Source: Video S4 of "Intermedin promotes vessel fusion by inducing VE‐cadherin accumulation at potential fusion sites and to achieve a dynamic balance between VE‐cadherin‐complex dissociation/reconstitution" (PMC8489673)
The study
The authors ask whether the peptide intermedin (IMD) affects how blood vessels join, and how endothelial cells handle the junction protein VE-cadherin (VEC). Part of the work films VEC together with Rab4 or Rab11, small GTPases of the fast and slow membrane-protein recycling routes.

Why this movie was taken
It belongs to the live imaging of cultured human umbilical vein endothelial cells (HUVECs) carrying lentiviral mCherry-VEC (red) and an eGFP-tagged Rab (green); yellow is overlap. From the text order this is most likely wild-type Rab11 with IMD treatment; the file itself does not name the Rab or treatment, so this is not certain. Single panel, inverted confocal microscope, one image every 15 s; recordings lasted 30-60 min, but the span shown here is not stated. White arrows labelled "start at 0'0"" mark objects the authors chose to follow. No scale bar is visible in the supplied frames.

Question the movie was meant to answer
How are the red and green signals arranged relative to each other, and how do they behave over time in these cells?

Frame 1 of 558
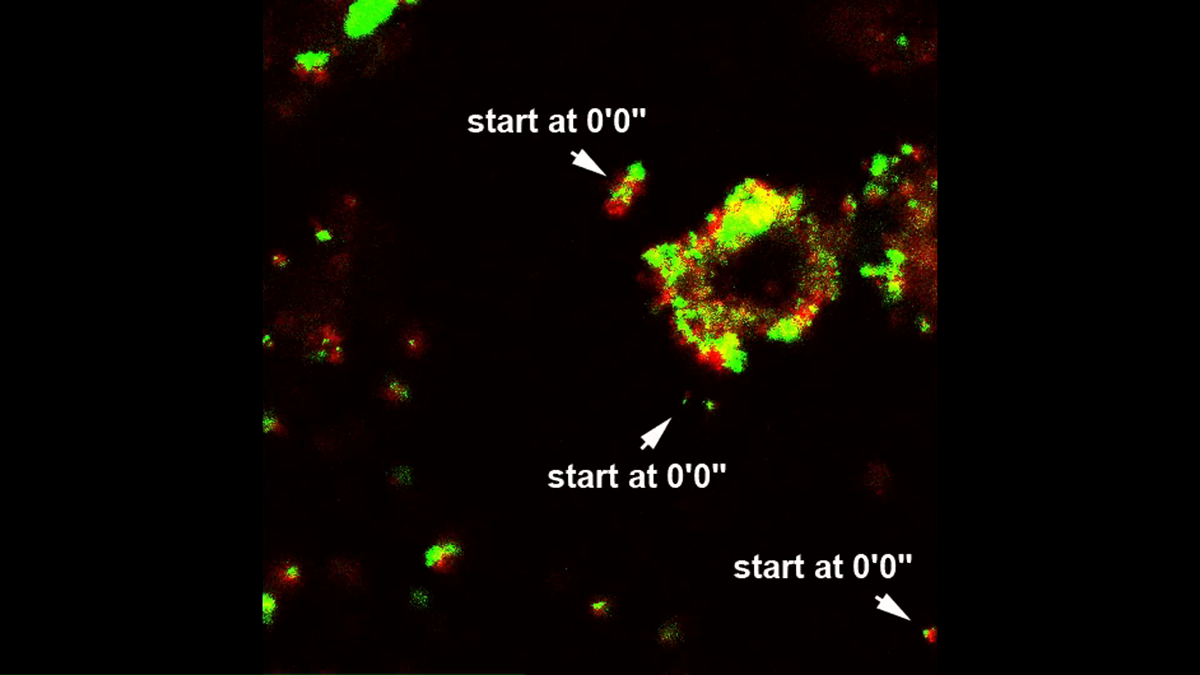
Endothelial cells hold the vessel wall together with VE-cadherin (VEC), which binds its counterpart on the neighbouring cell. This adhesion is constantly renewed: from other work, VEC is taken up into endosomes, then either degraded or returned to the surface. Rab4 marks the fast return route and Rab11 the slower one, through a recycling compartment usually near the nucleus. These HUVECs carry mCherry-VEC and an eGFP-Rab, probably wild-type Rab11 with intermedin, and the movie asks whether the two proteins travel together.

At the start, one cell holds most of its Rab and VEC in clumps around a dark centre, probably the nucleus. The two overlap most in the largest clump, as expected if VEC cargo is passing through a perinuclear recycling compartment, although such bright signal could exaggerate the overlap. Elsewhere in the ring, and in many scattered spots, Rab and VEC lie side by side, suggesting separate domains of one endosome or touching vesicles. The elongated arrowed cluster shows this well, with Rab at one end, VEC at the other and mixed signal between. VEC forms no continuous junction line here, so this plane mainly reports internal pools. A single frame cannot show which way any carrier is heading.

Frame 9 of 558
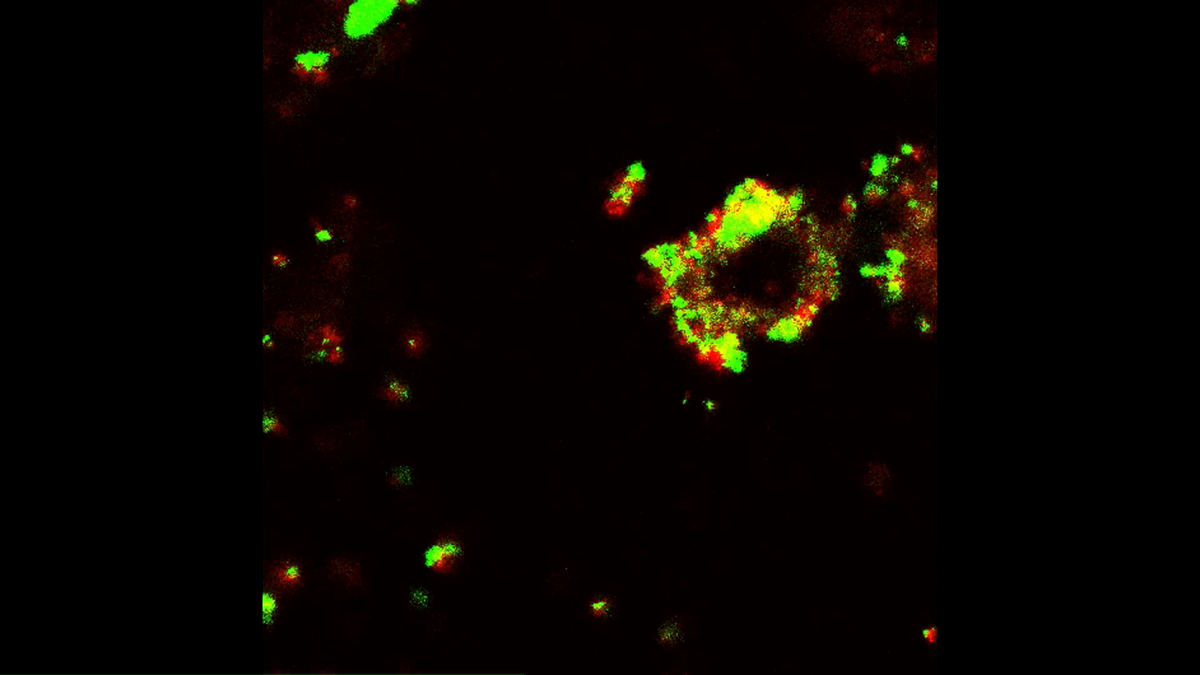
The endosomes show no visible change over this stretch. The Rab and VEC clumps around the presumed nucleus keep their shapes, the elongated cluster still has Rab at one end and VEC at the other, and the small spots just outside the ring have not moved. Even the fine speckle looks nearly the same, so the film is probably holding its opening image while the arrows are shown. If so, almost no biological time has passed, and this stillness does not show that the carriers are anchored.

The side-by-side arrangement of Rab and VEC therefore still rests on essentially one time point. Whether the two are parts of one endosome or merely neighbouring vesicles will depend on later images: linked domains should move together, while separate vesicles should be able to drift apart.

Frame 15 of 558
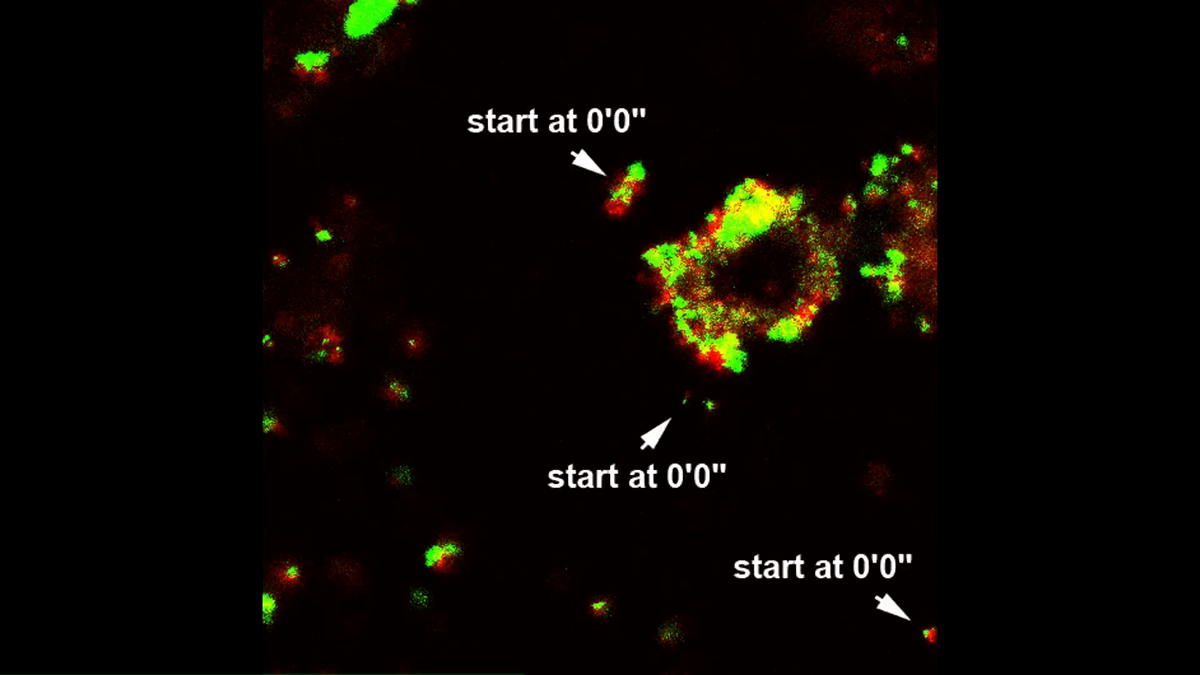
The endosomes again show no visible change. Rab and VEC keep the same outlines down to the speckle while the "start at 0'0"" labels are displayed again, so the film is almost certainly still holding its first image and this interval says nothing about transport.

The labels do show which carriers will be followed: the elongated cluster beside the ring, a tiny faint spot just outside the perinuclear clumps, and a small spot far from this cell's ring. All three lie apart from the crowded perinuclear pool, where single carriers could not be told apart, and in each a Rab patch sits against a VEC patch with little full overlap. They differ greatly in size, so they may be different things: the cluster is probably several joined or touching endosomes, and the small spots perhaps single transport vesicles. Their direction, and whether Rab and VEC stay together, remain untested.

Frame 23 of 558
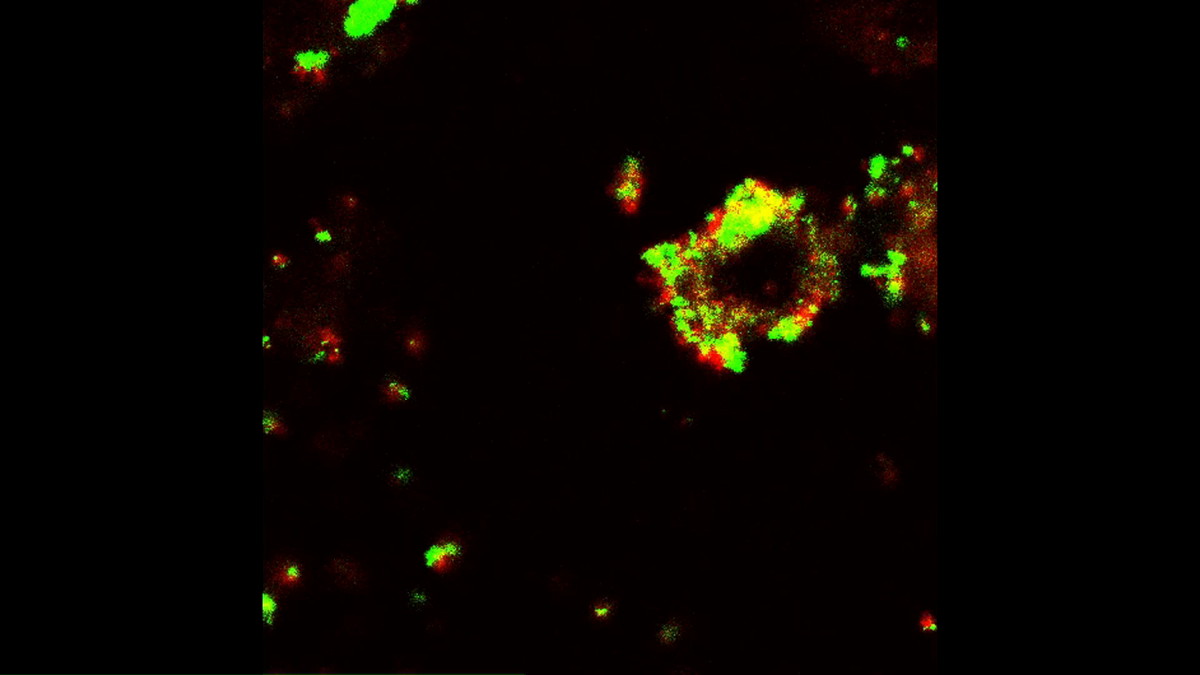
The peripheral carriers are now moving while the perinuclear Rab and VEC pool keeps its overall shape, so the film has left its opening image. The elongated cluster has swung more upright and become more compact, with VEC still at one end and a weaker Rab signal at the other. Staying together through this turn favours joined or tethered endosomes over chance neighbours.

The small distant carrier has shifted only slightly, but its Rab patch now sits on the opposite side of VEC. The carrier probably tumbled or its domains rearranged, although a delay between recording the two channels could add to such an offset.

Beside the ring, two faint spots now lie farther from the perinuclear clumps. Both may have moved outward, as expected for recycling along microtubules, but their changed brightness leaves identity uncertain: one could have left the focal plane. Outward movement does not yet show delivery of VEC to the surface.

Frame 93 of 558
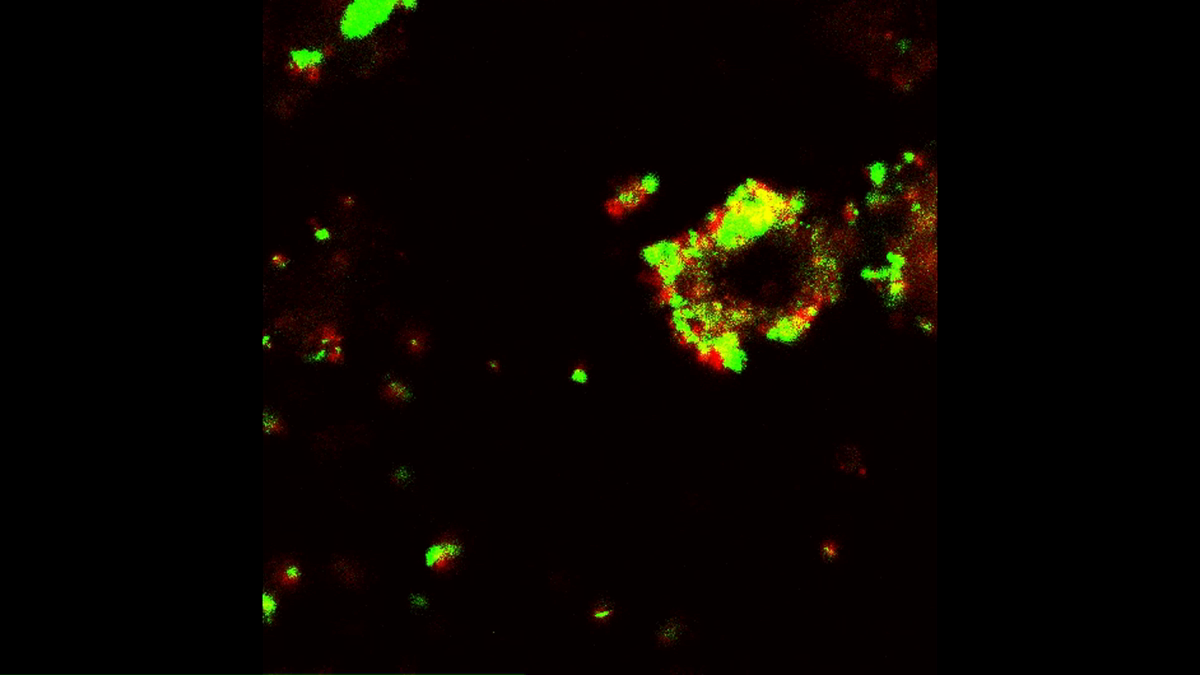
Rab/VEC carriers are travelling in both directions while the perinuclear pool stays put. The small carrier beside the ring brightens early, probably by entering the focal plane, then moves away from the ring and slows. It stretches, briefly shows two lobes, and becomes compact again, with VEC still against its Rab patch. Such stretching suggests a flexible tubular endosome pulled by motors, perhaps along microtubules, though two touching vesicles could look similar. A smaller VEC/Rab spot appears beyond it and moves on a separate path, so the two are independent carriers.

The distant carrier heads inward. It blurs to a faint VEC haze for several images, but the haze continues along its path before the carrier sharpens nearer the ring, so it most likely left focus and is the same body. Rab-positive VEC carriers are therefore not all heading to the surface.

Beyond the ring's far shoulder a small VEC/Rab pair sharpens and fades. On the other side, a blurred VEC spot with faint Rab shows close to the ring late in the interval. The elongated cluster stays nearly upright as its Rab end brightens, then swings sharply. Rab and VEC keep their opposite ends, strengthening the case for physically linked domains. No carrier visibly delivers VEC to the membrane.

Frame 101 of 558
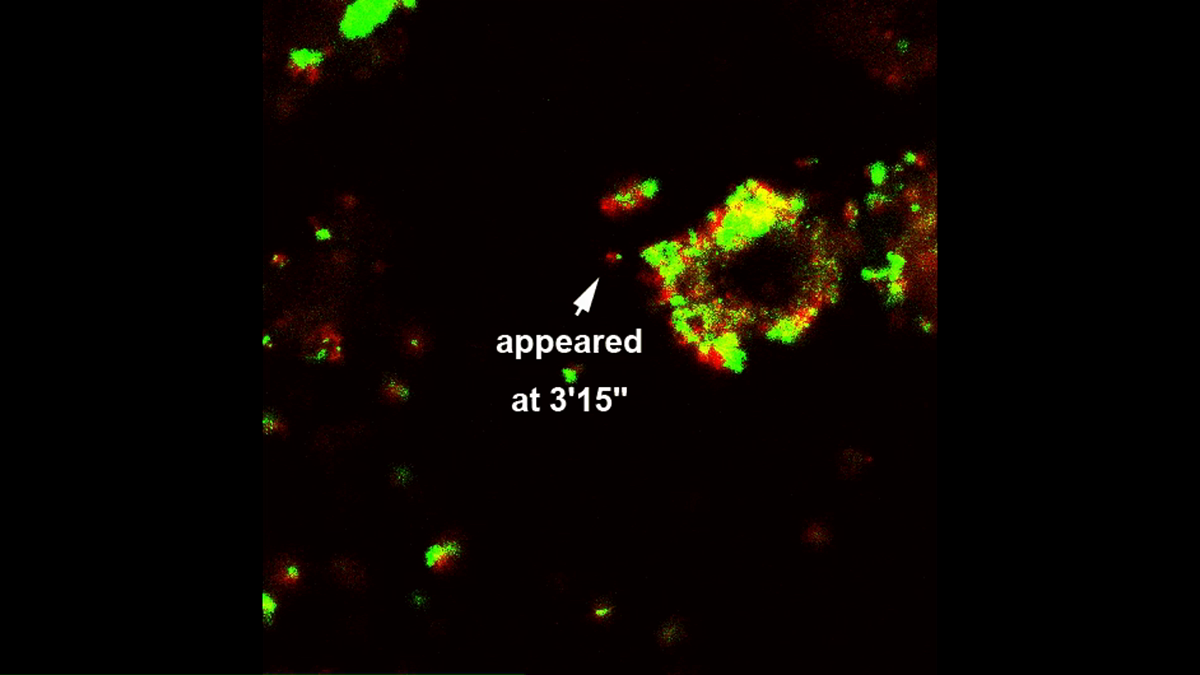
A small VEC/Rab carrier has sharpened just outside the perinuclear clumps, where the authors mark its appearance at 3'15". It probably rose into the focal plane rather than budding off in this interval, because a blurred VEC spot with faint Rab was already near this place two to three images earlier. No neck or tubule connects it to the recycling compartment, so where it came from remains unknown. VEC lies on its outer side and Rab on the side facing the clumps. The faint pair beyond another part of the ring has also come back into view, again with VEC and Rab side by side.

The earlier traveller has moved slightly farther out with VEC still attached, but in the reverse order, Rab on the outer side and VEC toward the ring. Because the carriers have opposite orientations, a fixed misalignment between channels cannot explain them all. The elongated cluster has stretched and tilted a little, keeping its polarity. The image is then held for the label, so the newcomer's direction is still unknown.

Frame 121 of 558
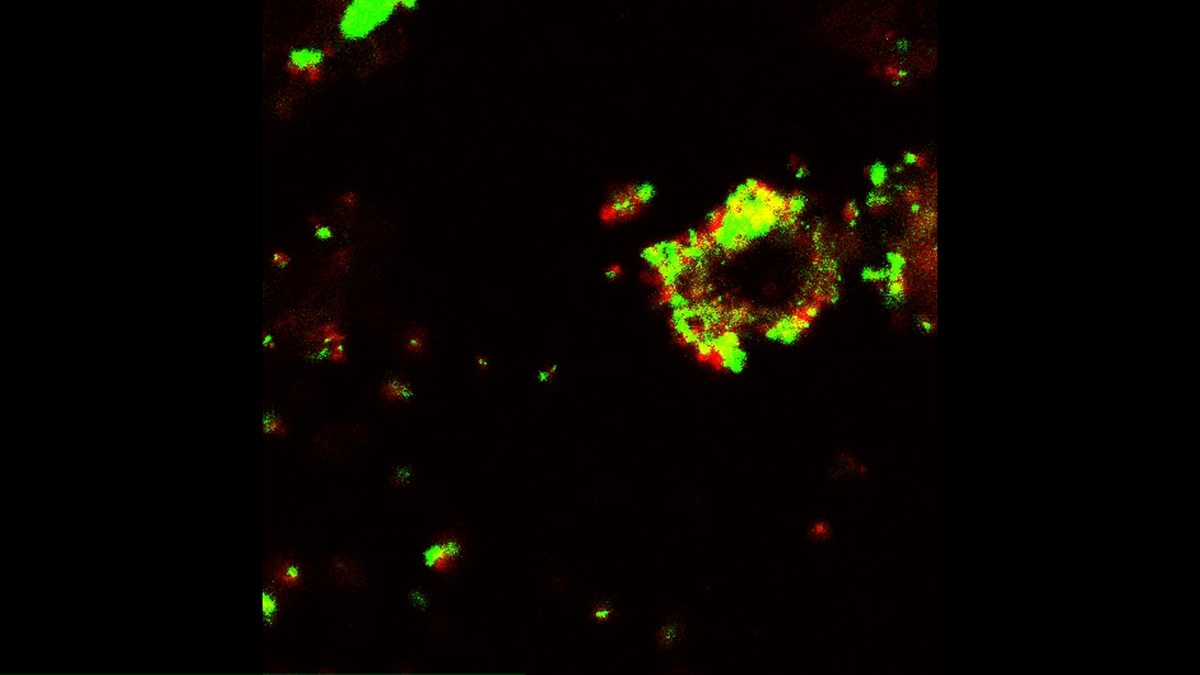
The two small VEC/Rab carriers now move differently, which fits separate motor-driven trips rather than a shared drift of the cell. The earlier traveller makes a clear step farther from the ring, with Rab on its leading side and a thin VEC-containing tail pointing back. It looks smaller and more drawn out, as a flexible endosome under pull would, though partial loss of focus could also shrink it.

The newcomer, once the label hold ends, shifts along the edge of the perinuclear clumps instead of outward. Its Rab patch swaps from the side facing the clumps to the outer side, while VEC stays attached. Staying paired through this turn favours linked domains, but its movement does not yet support export from the recycling compartment.

The faint VEC/Rab spot beyond the traveller sharpens again. It was already moving there before it blurred in the previous image, so it is most likely a separate carrier returning to focus, not a piece shed by the traveller. The elongated cluster and perinuclear pool barely change.

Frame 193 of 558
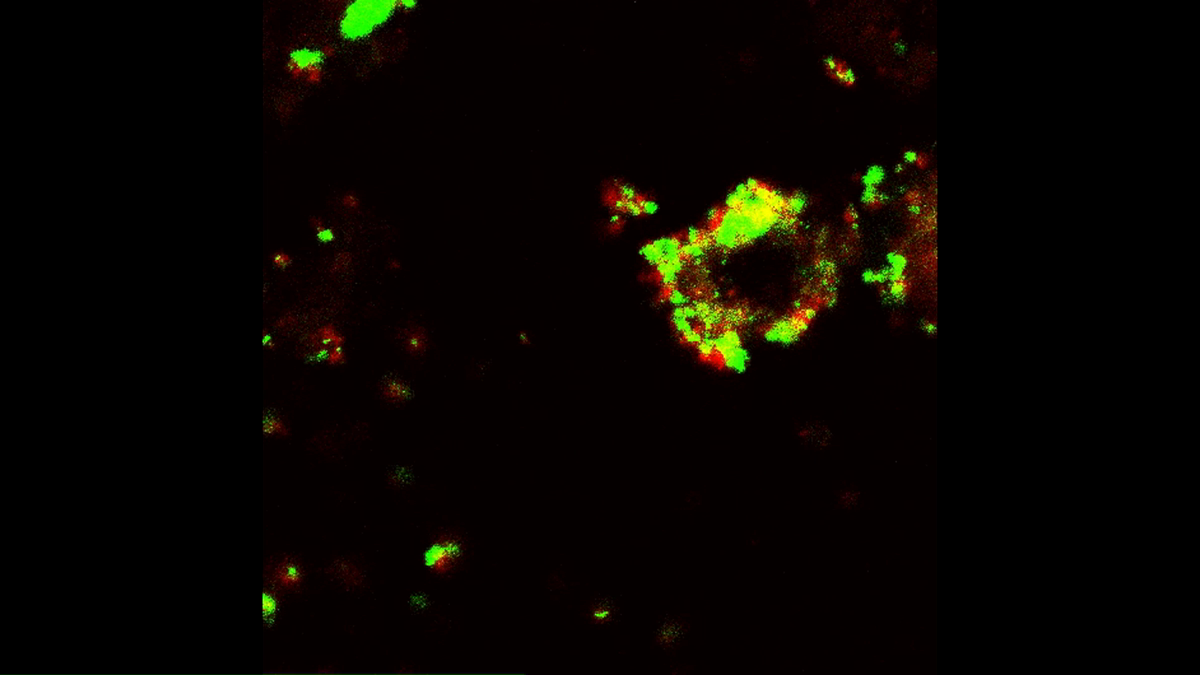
Endosomes outside the perinuclear pool are now meeting each other, suggesting that VEC carriers interact on their way rather than simply shuttling between pool and surface. The newcomer stretches, moves along the ring's edge and reaches the elongated cluster. A curved VEC-containing arm then bridges them, attached to the cluster's VEC end, while its Rab end keeps facing the ring as the cluster swings. The arm later separates, then lies close again, so this is probably transient docking or a tubule extending and retracting. Touching membranes would look the same, and fusion or cargo transfer is not shown.

Above the ring, the second faint pair hovers and edges outward. A separate small Rab-bearing spot comes in close to it and goes back out, and both fade without visible merging. Near a neighbouring VEC-rich region, a larger VEC/Rab carrier brightens, elongates and pulls away.

The earlier traveller blurs, flares again as an elongated Rab-rich body farther out, then blurs once more. The faint signal continues between these appearances, so it is probably one carrier moving outward through different depths. The distant carrier, now close below the ring, pauses there and briefly blurs. The perinuclear pool stays put.

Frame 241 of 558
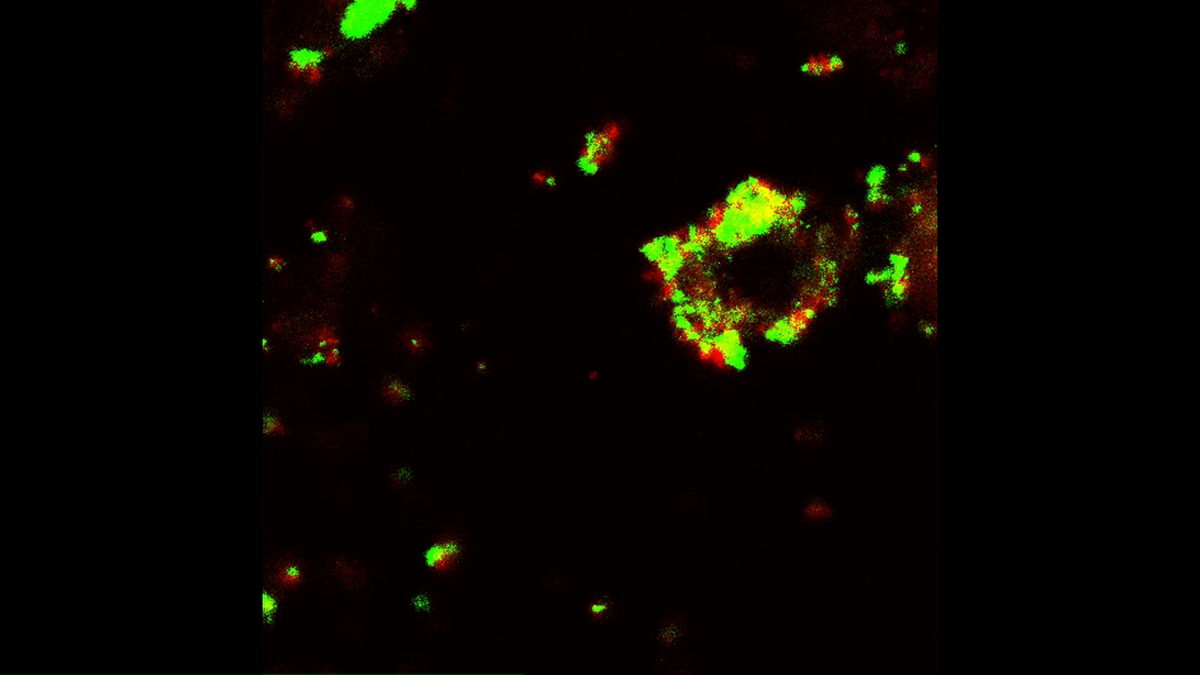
The VEC arm lying against the elongated cluster now leaves as a separate carrier, so their contact ended without visible merging. A small VEC/Rab body is clear of the cluster early in the interval and moves stepwise farther from it and from the perinuclear ring, ending with VEC outward and Rab behind. This looks like motor-driven departure, but whether it is the former newcomer, a piece pinched off the cluster, or has exchanged VEC is unresolved.

The cluster also turns, so its Rab end no longer faces the ring, then steps outward in the last part with both ends intact. The Rab end is therefore not permanently tethered to the pool.

The larger carrier above the ring swings and moves, showing several Rab patches along VEC, ending with Rab at both tips. This favours multiple Rab domains on one tubular endosome, or a chain of vesicles. Below the ring, the carrier that came in from the distant edge sharpens again and wanders back and forth instead of joining the pool, as a cargo held between opposing motors would. At the end its Rab dims while VEC remains and blurs; Rab may have dissociated or left focus.

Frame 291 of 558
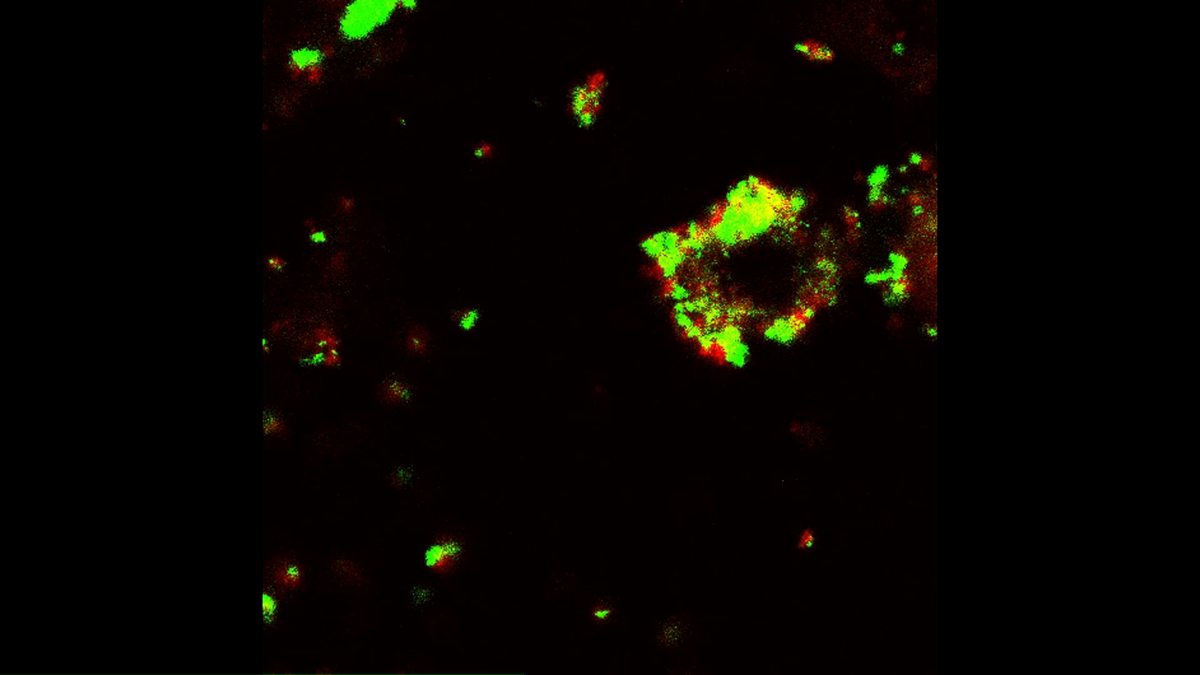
Carriers with the same Rab/VEC make-up are still travelling different routes. The body that left the elongated cluster keeps moving away from it and the ring. It repeatedly stretches into a thin, VEC-rich thread with little Rab, then makes its longest step late and ends compact, with Rab leading and VEC behind. This fits a flexible tubule under motor pull, and the reversed order suggests that neither domain is fixed as the front.

On the far side of the field, a Rab-rich carrier with little VEC brightens, probably entering focus, and shifts modestly toward the ring. It lies close to where the earlier traveller was last seen, so it is probably that same carrier, now about one ring width from its start and reversing.

Below the ring, the wandering VEC carrier shows Rab again early on, so focus or orientation now explains its loss better than lasting Rab dissociation.

The elongated cluster hovers, then steps outward at the end. Its compact Rab end becomes speckled along the body while VEC holds the outer end, perhaps because Rab domains spread or the cluster rotated. The perinuclear pool keeps its shape.

